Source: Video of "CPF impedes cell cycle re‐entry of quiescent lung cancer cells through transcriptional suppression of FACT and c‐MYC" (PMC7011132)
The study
The authors make human lung cancer cells quiescent (G0) in culture, release them, and test what CPF, an extract of three herbs used in Chinese medicine, does during the period after release.

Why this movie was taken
To follow a G0 reporter in living cells. A549 cells carry mVenus-p27K− (green), a fluorescent mutant p27 that cannot bind cyclin-dependent kinase but keeps the domain for ubiquitination; it is used as a marker of the quiescent state. Cells were held in contact inhibition for 3 days, then replated at lower density, with treatment starting at release. Three panels, left to right: DMSO (vehicle), CPF at GI50 (lower dose), CPF at GI90 (higher dose). The grey background appears to be transmitted light, though the paper does not say so. Spinning disc confocal, 20× objective, one image every 15 min for 36 h; each panel has its own printed clock. The scale bar values are not readable.

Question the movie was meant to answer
How does the green reporter signal behave over 36 h after release in each of the three conditions, and do the conditions differ?

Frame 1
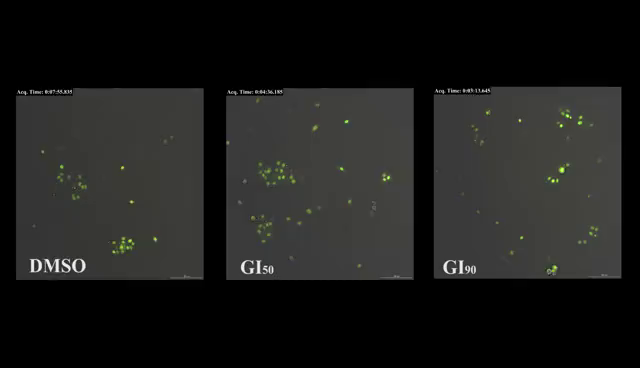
These A549 lung cancer cells have just been released from quiescence, and most of those easily seen still carry mVenus-p27K−. Normally p27 restrains cyclin-dependent kinases in G0. When crowding is relieved and growth signals return, ubiquitin ligases (in other cells, KPC around G0 exit and SCF-Skp2 later) mark p27 for the proteasome, freeing the kinases to drive the cycle [PMC8703172]. The reporter cannot bind these kinases, so it should not itself impose arrest, but it can still be ubiquitinated; its level reflects the balance of synthesis and destruction. The experiment asks whether CPF, present from release, changes how cells clear it.

Minutes into each panel's clock, the cells sit sparsely as loose clusters and singles. The compact, evenly spaced signals are probably nuclei, and most cell outlines cannot be seen, so they do not show how far the cells have spread. Reporter level varies from cell to cell in all three conditions, so quiescence depth or reporter expression is probably uneven. A few GI90 cells are especially bright, including one large one, which may be overlapping or rounded cells. Treatment time before imaging is unknown, so this is better taken as starting variation than a drug effect. Later loss could also reflect death or dilution by division.

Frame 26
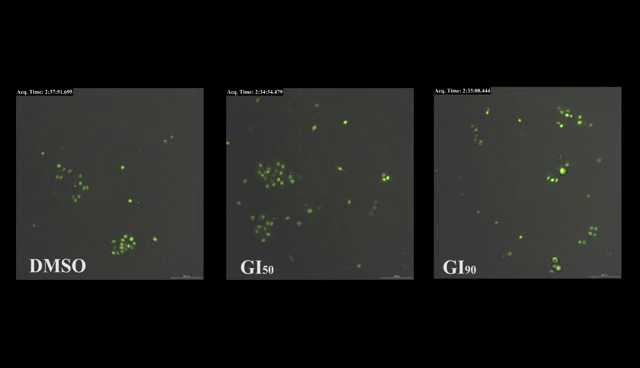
About two and a half hours after imaging began, the cells in all three conditions still hold mVenus-p27K−, so synthesis still roughly balances or exceeds destruction. The same cells stay labelled, bright and dim ones alike, with no widespread loss and no clear difference between vehicle and CPF. That is reasonable this early: in other cells, returning from G0 to S phase takes many hours, and in mouse 3T3 cells loss of this reporter marks entry into G1 [PMC8703172]. A hue shift shared by all panels is probably an imaging change, not reporter accumulation.

Most cells keep their positions, consistent with attachment. A few cells now show round outlines, including a nearly reporter-negative one at GI50 and several at GI90. Rounding could mean loosening, early death or mitosis, though a focus change may exaggerate it; no division is visible.

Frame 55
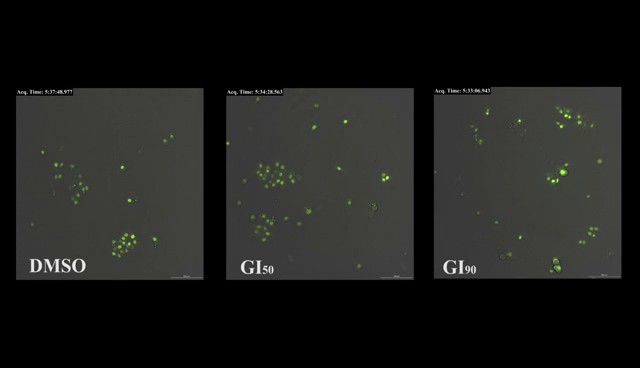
The cells have probably not yet begun large-scale clearance of mVenus-p27K−. Between about 2.5 and 5.5 hours, nearly all tracked cells stay labelled in all three conditions, and no division is visible. Some nuclei look slightly dimmer, including in vehicle, but the change is small and uneven, so CPF shows no clear effect yet. A steady level does not prove that the cells remain in G0: they may be rebuilding growth signalling and cyclin D before much of the reporter is destroyed.

Attachment is now better supported, because vehicle cells crawl slowly. In the looser cluster, two neighbours shift outward together while a third moves the other way, widening the gap between them.

At GI50, a small granular clump, probably debris or a dead cell, settles against the nearly reporter-negative round cell, while a pale, flatter cell beside them stays intact. Similar granular material also lies beside labelled vehicle cells and appears near one at GI90, so it is not specific to CPF; some may be drifting debris.

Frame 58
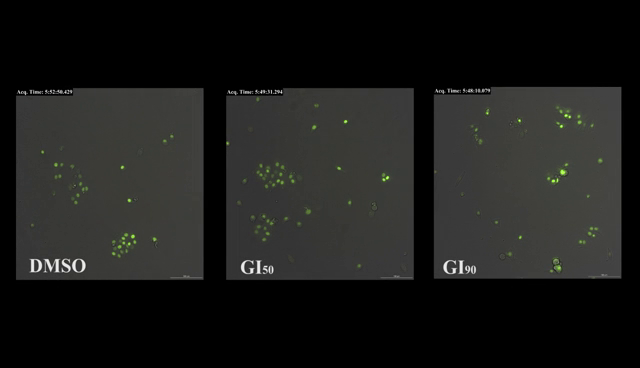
The cells show no clear biological change over these 15 minutes. In all three conditions the same nuclei keep mVenus-p27K− at about the same relative levels, and no cell visibly divides, newly rounds up or bursts. No tracked cell is therefore losing its reporter abruptly, though slow turnover would not show over so short a step. In other cells p27 is long-lived in G0 and is destroyed faster nearer S phase, so these cells are probably still in G0 or early G1, with or without CPF.

At GI50, some isolated cells have a tapered body or a thin process trailing from the labelled nucleus. This suggests that they are attached and polarised, so the lower CPF dose has not prevented adhesion in these cells. The granular clump, the round pale cell it touches and the flatter pale cell beside them are all unchanged.

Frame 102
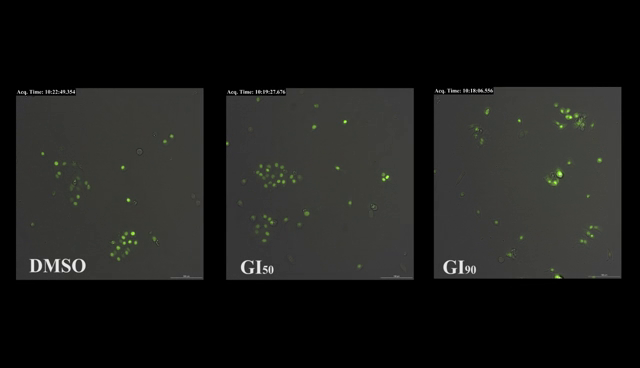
The vehicle cells are beginning to lose mVenus-p27K− unevenly. Several nuclei in the loose cluster, and the lone cell beside the compact cluster, fade gradually over these 4.5 hours, while the isolated bright cells and many in the compact cluster hold their level. No labelled cell visibly divides, so dilution is unlikely; destruction is probably starting to outpace synthesis in cells nearer G0 exit. GI50 nuclei also dim slightly, and the two panels' total signal has fallen by a similar amount, less than a tenth, so the conditions do not yet differ.

At the edge of the vehicle field a cell without visible reporter gives the first sign of proliferation: it rounds up by about 9.4 hours, is two bodies by 9.9, and these flatten by 10.1, as in mitosis. A second reporter-negative cell becomes sharply round at the end. Neither carried reporter, so they may already have been cycling.

At GI90, signal spreads from nuclei into the cell bodies of the upper group, whose total rises by about a third, so these cells accumulate reporter. Dark, granular material lands on this group within one interval near 9.4 hours and shifts position afterwards, so it is probably drifting debris rather than blebbing. The large rounded pair leaves most of the field, so it was poorly attached.

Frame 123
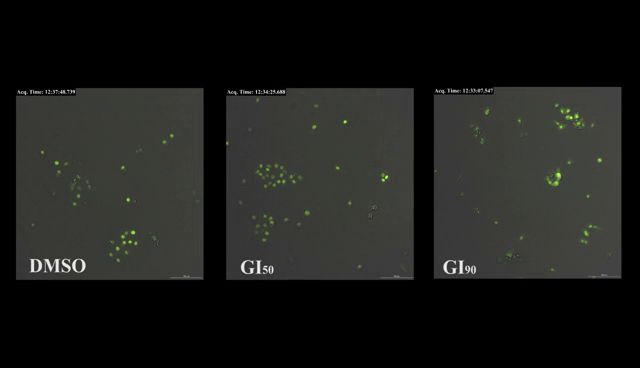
A second reporter-negative vehicle cell divides. The cell that was sharply round at 10.4 hours becomes two small neighbouring bodies by about 10.9 hours, and they stay paired and faintly gain mVenus-p27K− by the end, as daughters would in early G1. Because the parent carried no visible reporter, it may already have been cycling and does not time G0 exit in labelled cells. Those continue to fade slowly in the loose cluster, in one isolated cell and in the lone cell beside the compact cluster, while much of the compact cluster stays bright. The vehicle total is now about 15% below its early plateau.

At GI50, reporter levels hold in nearly all clustered cells, the first hint of slower clearance. The pale, flat cell next to the round one there rounds up at about 12.1 hours and turns rough and granular within half an hour without splitting, so it is probably dying.

At GI90, signal spreads further through the cell bodies of the central cluster, which close around a gap holding granular material, while the group beside the round pale cell dims. Misshapen cells suggest stress, making their brightness a poor measure of quiescence.

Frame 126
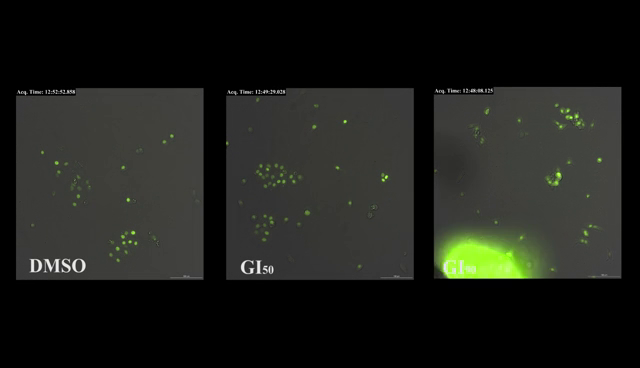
The cells have not changed their reporter state in these 15 minutes. In vehicle and GI50, the same nuclei keep mVenus-p27K− at the same relative levels and no labelled cell divides, so neither condition shows abrupt clearance. At GI50, the pale cell that had rounded stays rough and shrunken beside its round neighbour, which fits death rather than division.

At GI90, the huge saturated glow is almost certainly not reporter accumulation. It appears within one interval, is many times larger than any cell, and leaves neighbouring labelled cells in place at nearly their earlier levels. It is probably a floating, fluorescent object out of focus, such as a fibre or a clump of extract or debris; a dark shadow nearby may have a related cause. It hides the lower dim group, so those cells cannot be scored now. The central cluster remains misshapen, with slightly less signal on one side, although the difference is small enough to be cell movement or focus.

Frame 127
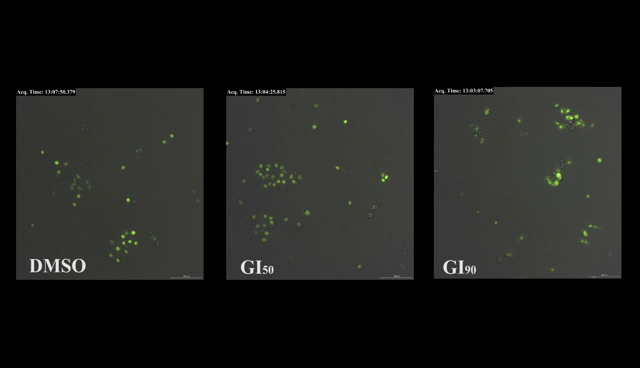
The cells keep their reporter state over these 15 minutes, and the GI90 glow is gone. Its complete loss within one interval confirms a passing fluorescent object, not a burst of mVenus-p27K− synthesis or of destruction. The isolated labelled cells beside it are still attached in the same places at about their earlier levels. The cells it covered can be scored again: one is dim and two-lobed, with a pale, reporter-negative round body nearby. The dark granules that lay against that cell before the glow have left with it, so they were loose debris rather than pieces of the cell. I see no sign that its two lobes are a division.

The GI90 clusters stay bright and misshapen. The dark material among the upper cells has shifted within this interval while the nuclei around it stay labelled, so it too is probably debris; the altered cell shapes are the better evidence of stress.

In vehicle and GI50, the same nuclei hold their relative levels and no labelled cell divides. A granular, reporter-negative outline newly appears away from the vehicle clusters, probably a drifting detached cell or debris.

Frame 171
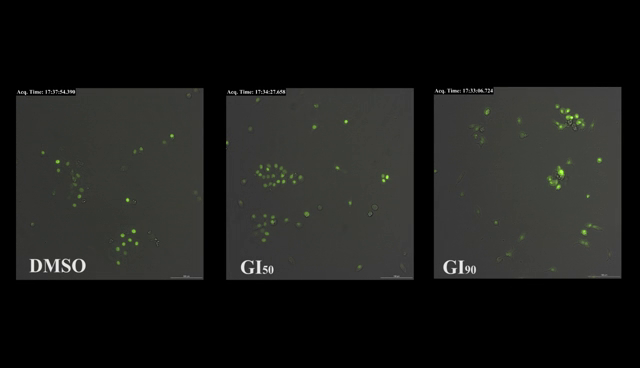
Vehicle cells now clear mVenus-p27K− one by one. An isolated cell between the two clusters falls to near background, with most of the loss between about 14 and 17 hours, as do dim cells at the edges of both clusters, without visibly dividing or bursting. The inner cell of the upper-right pair dims to about half while its neighbour does not. Bright neighbours hold their level, so bleaching or focus drift is unlikely to explain this. Destruction has probably overtaken synthesis as these cells leave G0, with KPC and then SCF-Skp2 plausible drivers.

The daughters of the division near 11 hours have stayed together and brighten steadily, and the pair born at the field's edge also gains reporter by about 15 hours. In mouse 3T3 cells this reporter likewise returns 2–6 hours after cytokinesis [PMC8703172], so p27 can rebuild when kinase activity is low.

GI50 cells mostly keep their reporter, with mild dimming in the lower cluster: total signal stays near 90% of its early level against about 70% in vehicle, strengthening the case for slower clearance. GI90 clusters shift shape and slowly gain signal, so their brightness cannot be separated from stress.

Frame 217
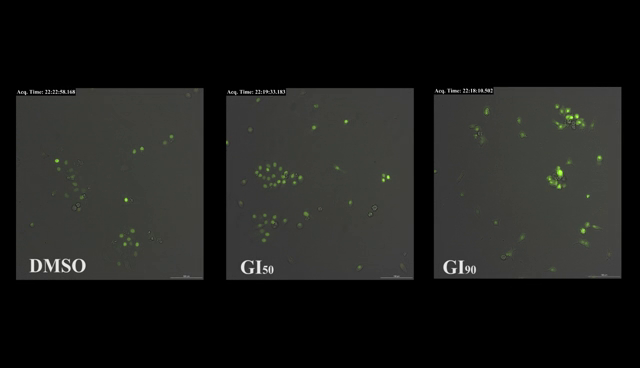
Vehicle cells are now clearing mVenus-p27K− more broadly, and their total signal falls to about half the early plateau. Over these 4.75 hours the once-bright compact cluster dims gradually, its lower-edge cells nearly to background, and the loose cluster and its outlying neighbour fade further. At the upper right, the outer older cell also begins to fade, while the daughter pair keeps its rebuilt signal. The isolated cell between the clusters and one at the loose cluster's edge stay bright, so G0 exit is probably asynchronous and bleaching is not the cause. A reporter-poor cell beside the loose cluster rounds up at about 21.9 hours and is two touching bodies by 22.4, probably a mitosis next to cells that have cleared the reporter.

GI50 cells largely hold their reporter, including the bright trio, so the contrast with vehicle is now clear and fits slowed G0 exit, although reduced protein turnover could look similar. The reporter-negative round bodies here shrink and roughen, as dying cells would. The large labelled cell gains a granular protrusion from about 20 hours, possibly a bleb or attached debris.

GI90 clusters remain misshapen and grow brighter, to about 1.2 times their early total, so signal there cannot establish quiescence.

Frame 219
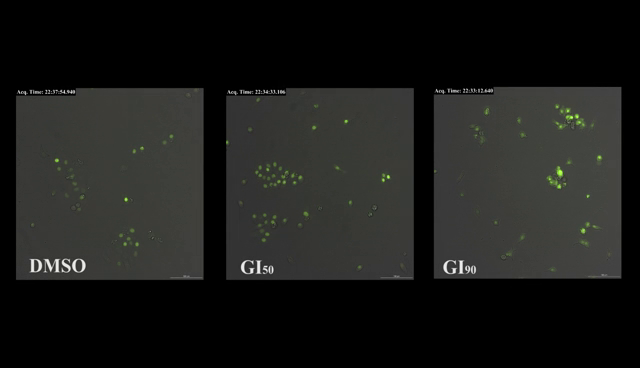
The cells do not visibly change their reporter state over these 15 minutes. In vehicle, the same nuclei stay bright or dim, and the slight fading across several of them is too small and too widely shared to separate from focus, so clearance of mVenus-p27K− remains gradual rather than a sudden collapse. At GI50, both clusters keep nearly every labelled nucleus at its relative level, and no labelled cell visibly divides, which leaves the contrast with vehicle as it was.

Beside the vehicle loose cluster, the two touching round bodies stay together but become paler and less sharp. This fits two daughters beginning to flatten after mitosis, and it makes drifting cells unlikely; a focus shift could add to the softening. The granular body beside the large GI50 cell persists with less contrast, so bleb and attached debris both remain possible. GI90 clusters keep their bright, misshapen appearance, consistent with continuing stress.

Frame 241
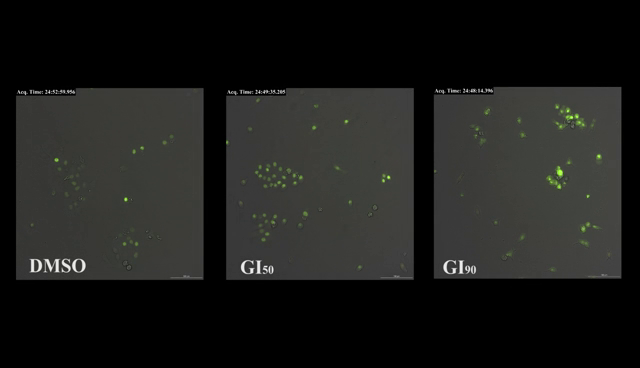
Vehicle cells now divide in the regions that cleared mVenus-p27K−. Over these 2.25 hours the loose cluster fades further and the compact cluster dims, taking the vehicle total to about 40% of its early plateau. At the compact cluster's lower edge, where reporter had already faded, two cells round up near 24.1 hours; one is a pair by 24.4 and the other becomes two touching round bodies by 24.9. In the loose cluster another reporter-poor cell rounds at about 23.1 hours, is a pair by 23.6 and flattens within the next hour. Division within regions that cleared the reporter supports genuine G0 exit there, rather than bleaching. The outer cell of the upper-right pair keeps fading, while the isolated bright vehicle cell holds its signal, so exit remains asynchronous.

GI50 clusters keep nearly all their reporter, apart from slight dimming in one of the bright trio, and no labelled cell visibly divides, which fits delayed cycle re-entry. The reporter-negative round bodies there change outline without re-spreading, so they are probably dying. GI90 clusters stay misshapen, without clearance, and their total continues to rise.

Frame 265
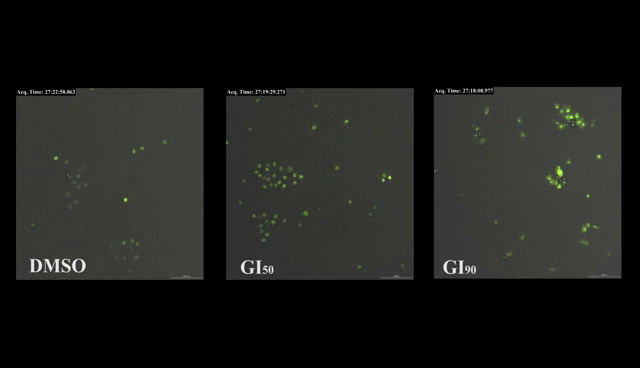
Vehicle cells have completed divisions in the compact cluster and some daughters rebuild mVenus-p27K−. The pair born near 24.4 hours at its lower left flattens, and two dim labelled nuclei lie there from about 26 hours, as expected if daughters accumulate reporter in early G1, when its destruction is slower. The pair born near 24.9 hours separates, but its two bodies stay compact to the end, one still sharply round. A further reporter-poor cell inside the cluster splits into two at about 26.6 hours. Several nuclei in the loose cluster also become easier to see, and the inner cell of the upper-right pair has partly regained signal, so reporter loss is not simply progressive. Its outer neighbour falls to near background, while the isolated bright cell holds its signal.

GI50 clusters keep their reporter without visible labelled divisions, so slowed clearance remains the likelier reading. One elongated cell there retracts its tail and becomes compact over about two hours while staying labelled, probably a loss of polarity rather than mitosis. GI90 clusters remain misshapen and still gain signal, which cannot separate retained quiescence from toxicity.

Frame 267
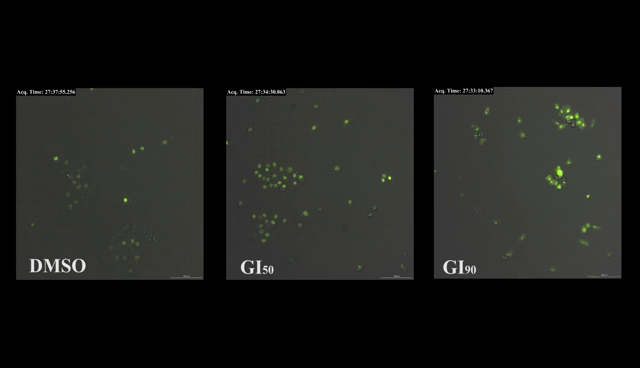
The cells make no clear reporter transition in these 15 minutes. In vehicle, the same dim nuclei persist in the loose cluster at about the same relative levels, and the isolated bright cell remains labelled, so neither rapid clearance nor further rebuilding of mVenus-p27K− is evident.

Thin, flat outlines with little or no reporter become easier to see beside the loose cluster and along the upper edge of the compact one. Since they appear together within one interval, a small focus change probably reveals cells already spread there, rather than new spreading. If they are intact cells, counting only labelled nuclei underestimates the vehicle population and misses cells that have cleared the reporter or never expressed much. The refractile two-lobed body in the loose cluster has stayed compact for about two hours, whereas most dividing pairs in this cluster flattened within about one, so it is more likely a dying cell or debris.

GI50 clusters retain their labelled nuclei without visible division, and GI90 clusters remain bright and misshapen, leaving the earlier contrast and the toxicity caveat unchanged.

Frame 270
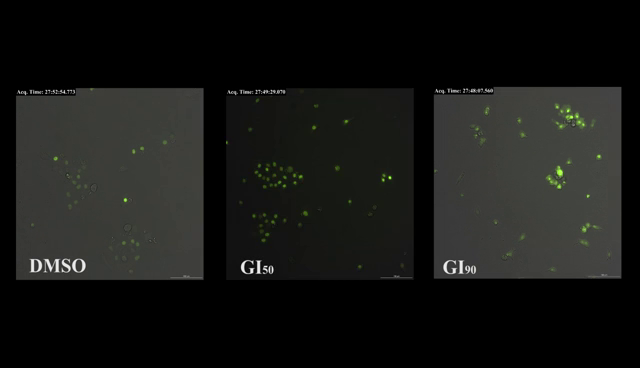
Two vehicle cells with little or no mVenus-p27K− are probably rounding up for mitosis. Sharp, round outlines appear within this interval, one beside the loose cluster and one at the upper edge of the compact cluster, where thin, flat outlines lay 15 minutes earlier. Entry into mitosis can round a spread cell this quickly, and both lie next to groups that had largely cleared the reporter, as expected if clearance precedes division. Neither has visibly split, so detachment, arriving floating cells or a focus change remain possible. Nearby labelled nuclei keep their levels.

GI50 cells have not changed their reporter state. The field darkens because transmitted light falls, while the same nuclei, including the bright trio, stay labelled at similar relative levels. Fainter outlines of the reporter-negative bodies and the large cell's protrusion therefore do not show that these structures were lost. GI90 clusters remain bright and misshapen.

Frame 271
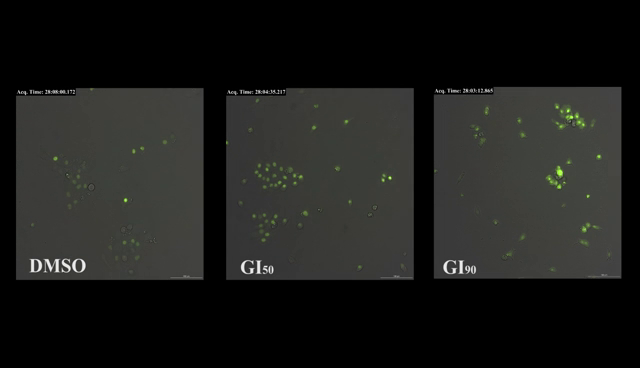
One of the two rounded vehicle cells has divided. At the upper edge of the compact cluster, two smaller outlines now lie side by side where a single round, reporter-poor cell stood 15 minutes ago, as expected after cytokinesis. Flat to paired in about half an hour is fast, but the reporter-negative cell at the field's edge near 9.5 hours did the same before its daughters flattened; daughters that re-spread here would settle it. The other cell, beside the loose cluster, stays sharply round and unsplit, consistent with mitosis still in progress. Both had little mVenus-p27K−, which again links division to cells that had cleared it. The isolated bright cell keeps its signal.

GI50 cells do not change: transmitted light has returned, and the granular protrusion on the large cell and the reporter-negative bodies reappear, confirming that they were never lost. Each of the bright trio stays labelled and undivided. GI90 clusters remain bright and misshapen.

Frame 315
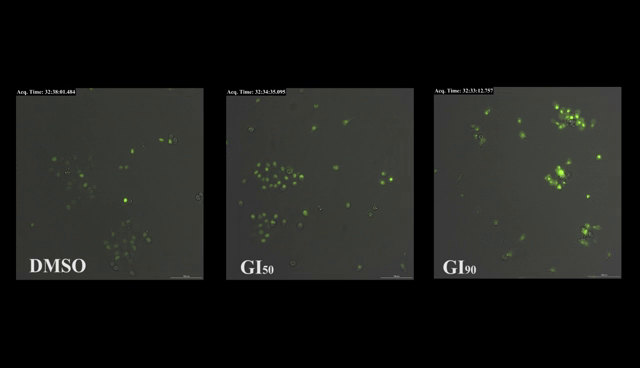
Vehicle cells now divide at many sites, and several lineages can be followed. The isolated cell between the clusters, reporter-negative since about 17.5 hours, becomes two bodies by 29.4 hours, and both daughters then brighten gradually. Beside the compact cluster, where a lone cell lost its signal by about 14 hours, a cell rounds up at 30.1 and is two by 30.6. These fit clearance, a reporter-negative S–G2 period, mitosis, then synthesis outpacing destruction in early G1 or on return towards G0. The inner cell of the upper-right pair still carries signal: it swells by 29.6 hours as reporter spreads through the cell, rounds by 29.9 and is two by 30.4, so complete clearance is not required for mitosis. Its faded neighbour rounds and splits near 32.1–32.4 hours. Further pairs form in both clusters and at the field's edge.

One daughter of the 11-hour division shrinks and fragments from about 30 hours, so its reporter loss reflects death. The bright cell at the loose cluster's edge starts to fade late; the isolated bright cell does not.

GI50 cells largely keep their reporter without visible labelled divisions. One pale cell rounds at about 28.4 hours and never splits, and two isolated labelled cells turn rough. At GI90, granular material lands beside the lower group near 28.4 hours, probably debris, while signal keeps rising.

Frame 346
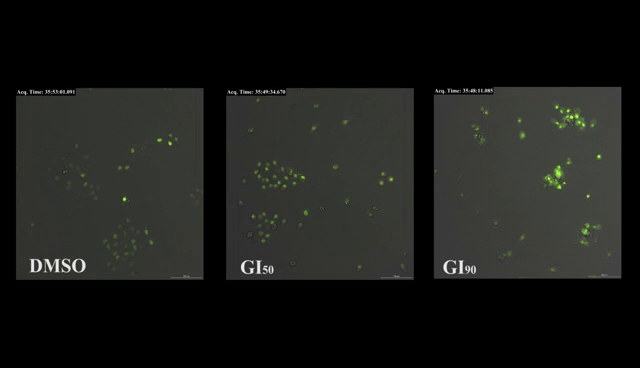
Vehicle cells are dividing at several sites, and their daughters rebuild mVenus-p27K−. At the upper right, the two pale, round daughters of the faded outer cell flatten by about 33.5 hours, and their nuclei brighten gradually to the end; the daughters of its labelled neighbour also brighten strongly. This order fits daughters re-spreading after mitosis, with synthesis outpacing destruction in early G1 or a return towards G0. Round cells at the field's edge also flatten by about 34 hours, and cells at the top of the compact cluster round up and flatten within about an hour. The vehicle total therefore climbs from about a third to nearly half its early plateau, and late reporter includes new post-mitotic protein, not only unreleased G0 cells. The bright cell at the loose cluster's edge fades to near background, leaving the isolated bright cell as the clear hold-out.

GI50 cells still keep most of their reporter, about 80% of the early total, but the brightest of the trio dims. A second pale cell rounds beside the lower cluster and roughens without splitting, and the one that rounded earlier is still undivided, so both are more likely dying or arrested than dividing. Delayed exit fits better than a proven block. GI90 clusters remain misshapen and have reached about 1.7 times their early total, so signal there still cannot be separated from toxicity.

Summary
Contact inhibition holds A549 cells in G0, where p27 is stable. After release, growth signalling normally leads to p27 ubiquitination and destruction, freeing cyclin-dependent kinases. mVenus-p27K− cannot bind these kinases but can still be destroyed, so its level reflects synthesis against destruction. Until about 5.9 h, cells in all three conditions kept their reporter. Vehicle cells then lost it gradually and one by one, with early fading by 10.4 h and broad fading by 22–25 h. Two reporter-negative vehicle cells divided early, at about 9.9 and 10.9 h; from 22 h on, many divisions followed, mostly among cells that had cleared the reporter, and one cell divided at about 30 h while still labelled. Many daughters then brightened, so reporter was rebuilt. GI50 cells mostly kept their reporter and positions, dimming slightly, with no visible division; a few rounded or roughened without splitting. GI90 cells became misshapen from about 10 h and, rather than just staying bright, gained signal, which spread through their cell bodies. Much of the dark granular material there arrived suddenly and moved, so it was probably debris.

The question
The conditions differ, and the movie answers this for the signal. Relative to about 5 h, total vehicle signal falls to about half by 22 h and a third by 30 h (compare 10:22 with 22:22 and 27:37), then recovers to nearly half by 35:53 as daughters rebuild reporter. GI50 signal falls only to about 80–85%, in nearly the same nuclei. GI90 signal rises to about 1.7 times, although some isolated cells there dim. A vehicle cell that stays bright throughout, and the steady backgrounds, argue against bleaching or display drift. CPF therefore goes with persistence of the reporter, which at GI50, together with the absence of divisions, fits delayed or blocked G0 exit. At GI90, unhealthy morphology prevents that conclusion. Reduced protein turnover could also preserve signal, and one field per condition leaves the size of the effect uncertain.

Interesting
First, one isolated vehicle cell stays bright to the end while its neighbours clear, even a cell at the loose cluster's edge that held out until about 28 h. It may be in deeper quiescence, senescent or poor at degrading the reporter. The persistence is clear, the cause a guess. Tracking longer with a CDK2 activity sensor, then staining for Ki-67 and senescence-associated β-galactosidase, would separate these.

Second, one vehicle cell shows the whole sequence: it cleared its reporter by about 17.5 h, stayed negative for about 12 h, divided at 29.4 h, and its daughters regained signal within a few hours, much as in 3T3 cells, where the reporter returns 2–6 h after cytokinesis [PMC8703172]. Another cell lost about 60% of its reporter, partly regained it and divided while labelled, so complete clearance seems unnecessary for mitosis. Daughters may choose between early G1 and renewed G0. Adding a histone marker and FUCCI sensor, and tracking daughters, would test this.

Third, GI90 cells accumulate signal beyond their nuclei. CPF may impair proteolysis or nuclear retention, or cells may overlap; extract fluorescence is also possible. I am sure of the rise, moderately sure of stress, unsure of mechanism. Reporter-free controls, caspase and membrane-integrity dyes, and a cycloheximide chase would distinguish these.

